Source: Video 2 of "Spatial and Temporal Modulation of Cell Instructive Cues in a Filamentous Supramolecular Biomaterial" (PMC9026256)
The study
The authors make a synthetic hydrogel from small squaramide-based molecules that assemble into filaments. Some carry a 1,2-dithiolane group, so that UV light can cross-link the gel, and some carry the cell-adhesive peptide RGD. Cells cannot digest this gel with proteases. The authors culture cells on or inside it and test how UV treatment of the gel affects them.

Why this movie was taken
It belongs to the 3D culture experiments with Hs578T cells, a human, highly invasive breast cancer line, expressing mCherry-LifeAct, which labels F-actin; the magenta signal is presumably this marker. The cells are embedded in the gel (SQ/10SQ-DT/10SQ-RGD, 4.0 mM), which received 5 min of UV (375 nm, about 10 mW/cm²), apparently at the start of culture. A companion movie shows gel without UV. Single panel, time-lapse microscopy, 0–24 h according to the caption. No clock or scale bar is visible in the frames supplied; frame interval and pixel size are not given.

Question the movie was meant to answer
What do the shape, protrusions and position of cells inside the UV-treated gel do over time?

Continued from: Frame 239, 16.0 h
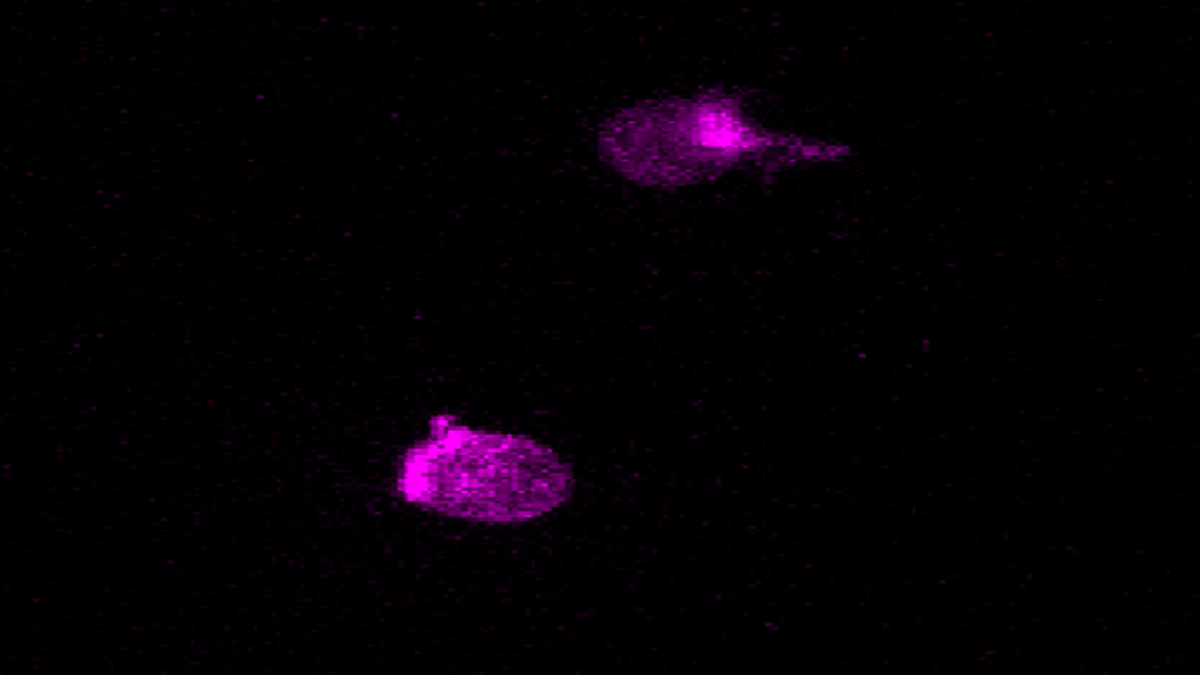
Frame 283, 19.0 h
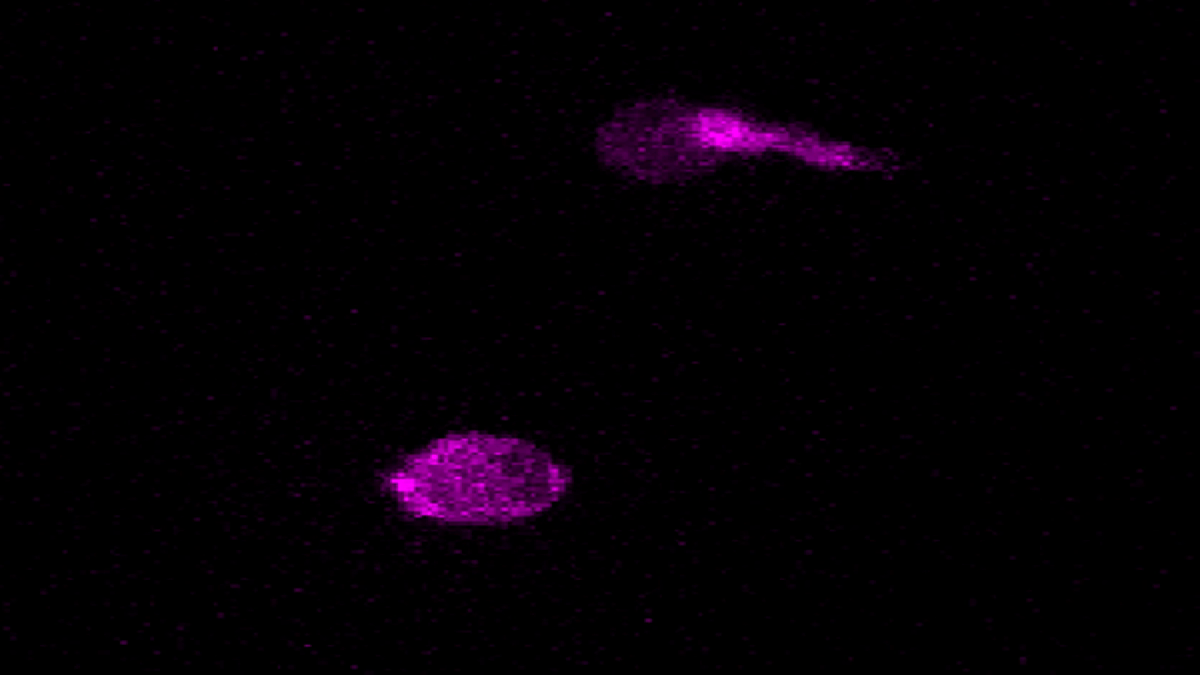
The dimmer cell consolidates its process, whereas the brighter cell largely dismantles its actin cap. The process lengthens mainly between 16.5 and 18.0 h to roughly 0.9 of a body diameter. Its tip then nearly stalls while the shaft thickens and gains LifeAct signal by 19.0 h. A small spur near its base is gone by about 17 h, leaving one dominant protrusion. The region beyond the body rises from about a sixth to a third of the cell's LifeAct signal as the body dims and narrows. Because the cell's total stays nearly constant, actin and probably cytoplasm are moving into the process. Its persistence for over four hours suggests better grip or an easier path than earlier probes had, yet the rear stays fixed.

The brighter cell retracts its knob by 16.5 h and keeps a thick crescent until 17.1 h. The crescent then thins over about half an hour, probably through net actin disassembly or dispersal. Its total signal also drops by roughly a tenth or more while its neighbour's holds, which LifeAct leaving filaments would not cause, so part of the loss is probably a focus change or loss of probe. Short-lived points follow, and by 19.0 h a small F-actin focus forms a tip at the same end: polarity weakens without reversing, and the cell has not travelled.

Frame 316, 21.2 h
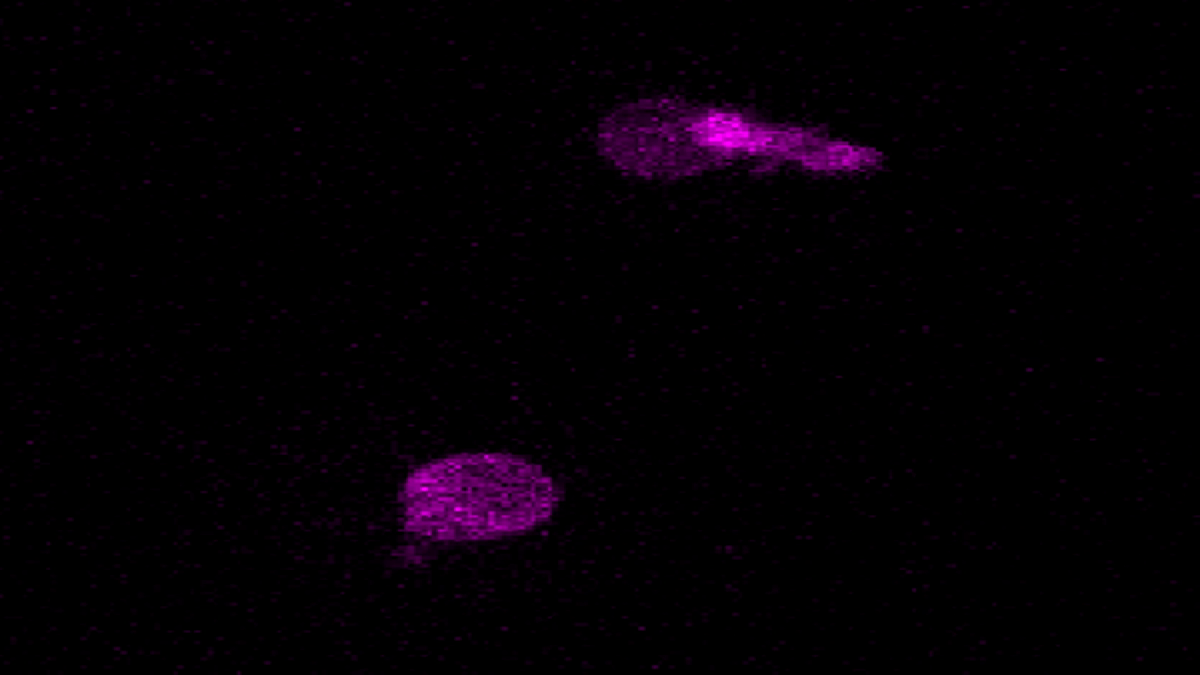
The dimmer cell fills its long process more than it extends it. The tip gains slightly until about 20.2 h, to about one body diameter, then ends slightly short of its 19.0 h reach, blunter and richer in F-actin; the shaft broadens and a faint side spur appears near its base by 21.2 h. The region beyond the body rises from about a third to nearly half of the cell's LifeAct signal by 20.8 h, when F-actin stretches along the shaft, while the body stays narrowed and the rear fixed. This supports progressive transfer of actin and probably cytoplasm out of the body. Part of it then returns to the basal focus by 21.2 h, so the transfer is reversible. The path may still be too narrow for the body and nucleus.

The brighter cell keeps probing without lasting success. Its tip withdraws by 19.4 h and a nub is brief at 19.8 h; an F-actin focus then shifts along the same end by 20.5 h, disperses by 20.9 h, and a faint wisp emerges from that corner by 21.2 h. The body shifts gradually toward that side by roughly a fifth of its width while its neighbour stays put, so it may be pulling or settling within its pocket. Its total LifeAct signal falls by about a quarter as its neighbour's rises slightly, so bleaching common to both is not the cause; a slow move out of the focal plane is possible.

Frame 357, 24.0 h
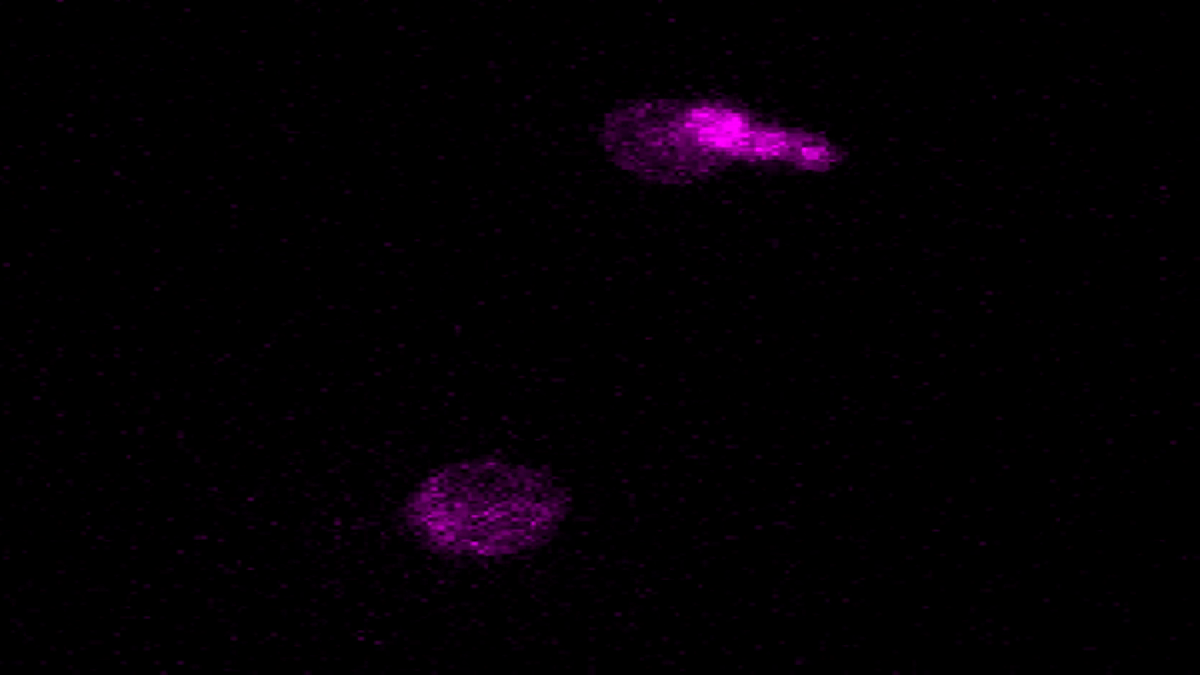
The dimmer cell begins to withdraw its long process after largely holding its reach until 22.7 h. The side spur is gone by 21.7 h, and F-actin spreads from the basal focus along the shaft by 22.7–23.1 h. The tip then draws back at a fairly steady pace, and the process loses about a third of its length by 24.0 h as F-actin condenses again at its base and the share of signal in the process falls back. Actomyosin contraction with loosening tip grip probably drives this, though tilting out of focus could contribute. The rear stays fixed, so the cell retracts its front rather than pulling its body forward, which weakens the earlier suggestion of better grip. Extension and retraction cycles do precede migration of some breast cancer cells in highly plastic gels (PMC6175826), so one retraction is not proof of a dead end.

The originally brighter cell turns its wisp into a knob on a narrow neck by 21.6 h, loses it by 22.4 h and rounds up. It no longer holds a dense F-actin focus, but by 24.0 h a faint gradient persists, brighter toward the old actin-rich side, so polarity has faded rather than clearly vanished. Its signal has dropped by about a further third since 21.2 h while its neighbour's has not, and focus loss could contribute. Over 24 h, both cells probe repeatedly without translocating; the movie alone cannot show whether cross-linking is responsible.

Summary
Two separate Hs578T cells repeatedly rebuild their F-actin and probe a gel they cannot digest, but neither moves as much as half a body diameter in 24 h. Protrusions probably arise from local actin assembly or contraction-driven pressure and can deform or thread between filaments, while the bulky body and nucleus stay confined.

The brighter cell starts as a round cortical shell, forms a lobe within about 12 min by 2.6 h and absorbs it by 4.0 h. It reverses polarity around 5.3 h and builds a second front, which stalls and is reabsorbed by 11.5 h. Short probes follow from that region; its actin crescent thins from 17.1 h, and the cell ends rounded and weakly labelled, with only a faint gradient toward its old front.

The dimmer cell begins irregular and makes brief spikes and knobs, mostly near one actin-rich end. From 14.8 h that end sends out a fine process, which nears one body diameter by 18.0 h, thickens and takes up nearly half of the cell's LifeAct signal by 20.8 h, largely holds until 22.7 h, then loses about a third of its length. The rear stays nearly fixed.

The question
The movie answers the descriptive question clearly for these two cells. Their bodies stay compact and nearly round (the picture is stretched sideways about 1.7-fold), their protrusions are mostly short-lived, and their net displacements are about a fifth of a diameter or less. The 0.0, 5.3 and 11.5 h frames show changing actin polarity with little displacement; 16.0 and 24.0 h show that even a long process does not bring the body forward. The late shift of the brighter cell could be settling or pulling within its pocket.

The companion movie without UV gives a comparison. There, one cell grows a long forked process by about 16 h and its body follows by more than two diameters, partly out of view; the other stays compact near its start for about 20 h, then travels roughly one and a half diameters. (Its last image jumps back to an early scene and is ignored.) This fits cross-linking restricting movement, as low-plasticity gels restrict other breast cancer cells (PMC6175826). But with two cells per movie, one plane, and a compact cell in both gels, it does not prove it, and the UV dose itself could affect cells. More cells, and UV on a gel lacking dithiolane, would separate these.

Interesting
First, the dimmer cell's actin-rich end outlasts individual protrusions, surviving their loss at 11.5 h and later giving rise to the long process. This suggests a polarity memory, or a locally softer path. I am fairly sure of the persistence, unsure of the cause. Imaging a Rac or Cdc42 sensor with tracer beads in the gel would separate these.

Second, filling a process is not enough to move. The dimmer cell shifts signal into its process for about six hours while its body shrinks slightly, yet the rear never follows and part of the signal returns. In other plastic gels the nucleus cannot follow until the channel is several microns wide, and contractility is needed to migrate but not to protrude (PMC6175826). A nuclear label, gel-channel imaging and myosin inhibition would test whether the nucleus or weak pulling is the limit. Likewise, the brighter cell absorbs both lobes by drawing its rear in while the front stays nearly fixed, around 2.6–4.0 and 9.7–10.5 h, which suggests contraction against an anchored or blocked front.

Third, the brighter cell loses its cap and about two-thirds of its total signal, while the dimmer cell's signal does not fall and it makes the longest process. Bleaching or lamp drift common to both is therefore unlikely to explain it; focus drift, which can dim one cell and brighten another, loss of probe or declining health could. High LifeAct levels slow actin turnover and migration in mesenchymal stem cells (PMC6397297), so dose could also matter. My confidence is low with two cells. Z-stacks, a cytosolic reference dye, a viability marker and cells sorted by expression level would help.

